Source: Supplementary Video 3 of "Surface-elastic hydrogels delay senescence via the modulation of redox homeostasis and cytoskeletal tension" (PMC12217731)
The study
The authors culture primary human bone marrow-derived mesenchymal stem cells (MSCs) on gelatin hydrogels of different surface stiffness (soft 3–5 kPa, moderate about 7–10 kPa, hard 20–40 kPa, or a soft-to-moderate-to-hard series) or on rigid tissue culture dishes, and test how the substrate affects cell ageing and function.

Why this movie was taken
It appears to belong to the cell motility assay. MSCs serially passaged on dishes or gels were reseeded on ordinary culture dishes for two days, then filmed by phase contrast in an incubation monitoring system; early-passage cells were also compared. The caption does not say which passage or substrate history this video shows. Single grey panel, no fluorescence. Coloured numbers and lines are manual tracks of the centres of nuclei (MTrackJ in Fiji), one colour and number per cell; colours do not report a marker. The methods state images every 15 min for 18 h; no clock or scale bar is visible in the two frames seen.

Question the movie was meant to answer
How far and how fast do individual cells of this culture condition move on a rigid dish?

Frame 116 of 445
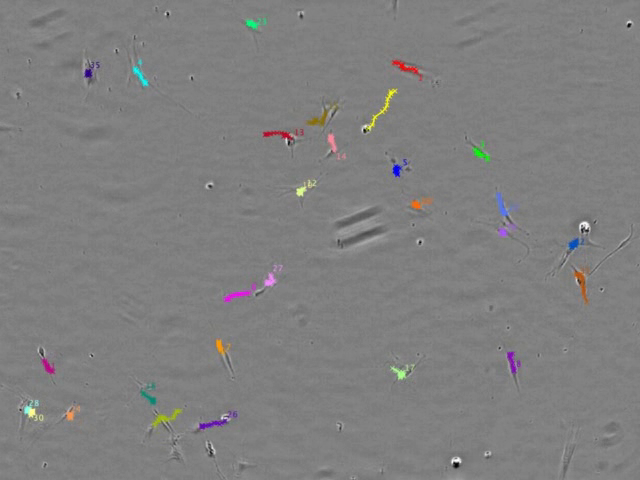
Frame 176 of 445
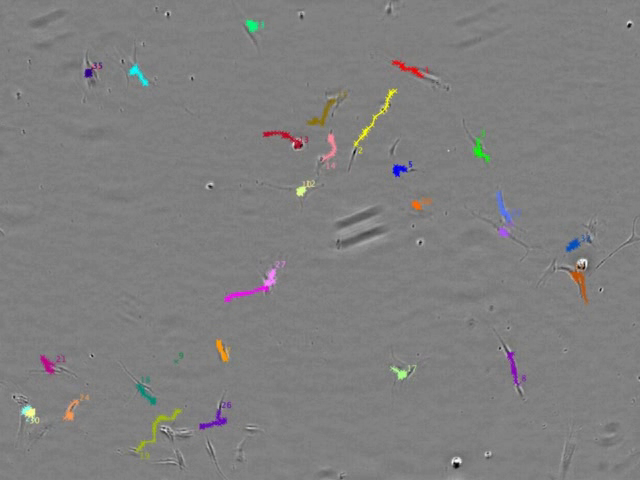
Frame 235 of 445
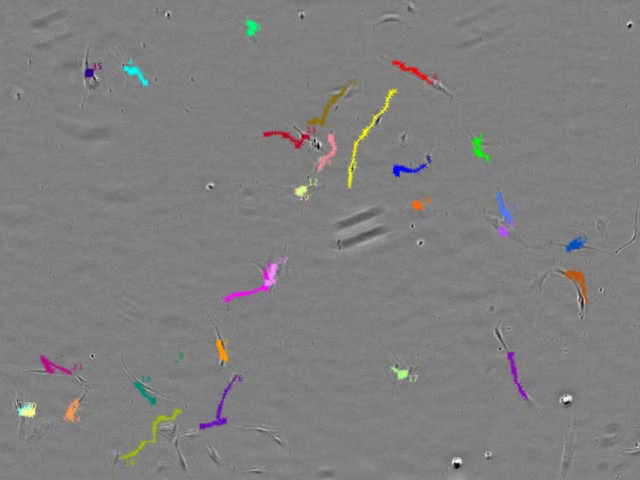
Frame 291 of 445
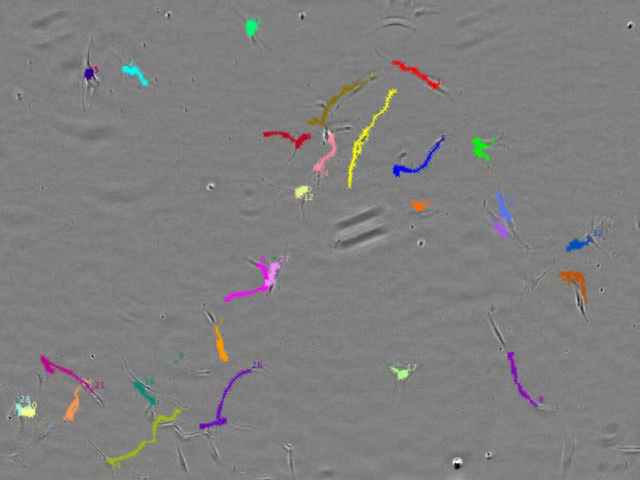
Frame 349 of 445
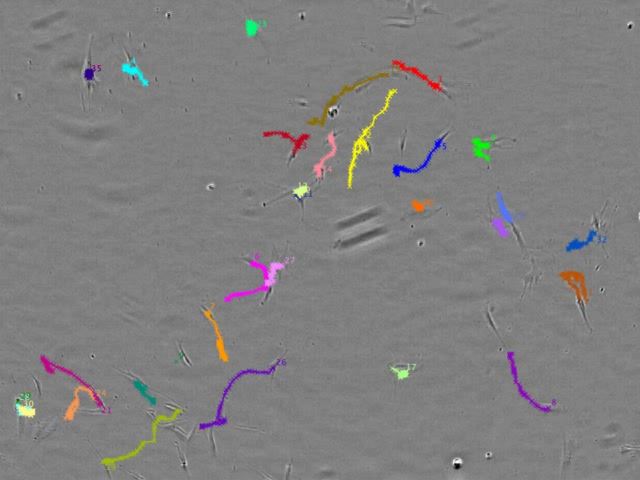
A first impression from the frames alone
Sister cells far apart reverse within about an hour of each other and return toward the middle of the mother's path. Seen: after cell 2 divides, the tracked daughter runs on in the mother's heading while her sister goes back almost to the mother's starting point. The sister turns at about frames 203-216 and the tracked daughter at about frames 216-229. At roughly 2.5 min per file frame, that is within about an hour. Both then travel toward each other along the same line, although they are several cell-body lengths apart with no visible bridge. Inference: sisters may inherit a similar internal clock for persistence, for example the time needed to rebuild a centrosome-Golgi axis. An unresolved thin strand or a shared trail could also act on both. One pair cannot exclude coincidence.

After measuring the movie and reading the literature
Sister cells turn back together, probably by coincidence
Two daughters of one dividing stem cell ran apart and turned back within about 15-30 minutes of each other, but an unrelated cell nearby turned at the same time and the two other sister pairs that could be followed did not match, so there is no evidence that being sisters set the timing.

The test that would decide this, comparing turn times of many sister pairs with unrelated pairs, could not be completed: my automatic tracks failed their check on cell 2. What follows rests on hand-followed cells. Matched reversal was seen in 1 of 3 clearly followed sister pairs.

Mesenchymal stem cell 2 crawls down and left, rounds up and divides at file frames 113-125. The tracked daughter continues in the mother's direction; the untracked sister goes back up the mother's path. She can be followed at nearly every distinct image, so the first reader's identification holds. The file contains 74 distinct images, one per six file frames, matching 15 min sampling.

Both reversals are real and closer in time than first claimed. The sister pauses at (390,100) from frame 197 to 209 and is moving back by 215; the tracked daughter is lowest at 215 and higher at 221. That is 15-30 min apart, or about 45 min if the start of the pause is counted, with about 92 pixels between them. Image shift is at most 0.1 pixel per step, so this is not drift. No strand is visible, though the drawn track hides part of the line. They only partly converge: the sister leaves the line to the left, the tracked daughter later to the right.

The inference that sisterhood matters is not supported. The untracked daughter of cell 5, from another division, reverses at frames 215-227, while her own sister does not reverse. An isolated pair in Video 4 separates without either reversing. Pairs in Videos 1 and 5 were not followed.

Coincidence is my preferred reading, at about 65%. Reversals are common in some cells: cell 5's untracked daughter turns about three times and track 24 twice. From these few cells I infer, very roughly, a 10-50% chance that a second cell turns within an hour of the first. Against coincidence, three neighbouring cells from two lineages turned almost together, so a local cue remains possible, although tracks 5 and 21 did not respond.

The sister turns about 9 pixels short of the mother's recorded start, which would fit the footprint-guided reversal described for epithelial cells on lines (PMC8257581). That is a resemblance, untested here, and would explain place rather than timing.

The source paper plots only pooled distance and speed in its motility figures, all opened. I found no report of matched sister reversal.

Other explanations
1. Common local or external cue (about 15%). For: three neighbouring cells turn at f209-227. Against: tracks 5 and 21 pass through that time without reversing, and return directions differ. Not tested by medium, temperature or population data.
2. Footprint memory (about 10% as the main cause; it may add to any other). For: the sister retraces the mother's path and turns about 9 px from its recorded start; the tracked daughter returns over her own path. Against: the mother's path before frame 1 is unknown, and both cells later leave the line. It would explain place, not simultaneity.
3. Inherited persistence clock (about 5%). For: both turn about 15 images (roughly 4 h) after the same division. Against: cell 5's sisters and the Video 4 pair do not match, and an unrelated cell does.
4. Residual bridge or tether (about 2%). No strand seen at 92 px; not excluded under the overlay.
5. Local obstacle for the lower daughter (about 3%). Dark streaks begin about 20 px beyond her turn; no visible contact, and it leaves the sister unexplained.
6. Wrong identity, drift or splice: rejected.

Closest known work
PMC8257581 (opened, matching passages only; Nat Commun 2021, Cell migration guided by long-lived spatial memory): isolated MDCK cells on fibronectin lines run, reverse at the edge of their own footprint and oscillate. Same: back-and-forth on visited ground. Differs: epithelial cells, micropatterns, no sister comparison. What would be left as new is only matched sister timing, which the counts here do not support.
Not opened, abstract openings only: PMC6299096 (lineage correlations in intermitotic and apoptosis times, not motility); PMC10431708 (fibroblast tracks steer cancer cells); PMC5702049 (sister separation in intestinal organoids). Checks gave nothing closer; the search covers titles and abstracts of open papers only.

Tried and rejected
Automatic recovery of tracks from overlay colours and labels to get a population reversal rate: two runs returned no output. A third failed its check: for cell 2 it gave turns at k4, 27, 38, 52 and 65 instead of the visible turn at k35, and it found only 4 motile tracks in the main movie. Its rates are not used. Automatic bright-blob search for divisions returned mostly debris; divisions were judged by eye. A check crashed after the main movie, so drift was not measured in the others. Divisions or tracks 14, 15, 18, 21 and 24 were viewed, but sisters spread, meet neighbours or go under tracks, so they are weak negatives and not counted in the 3.

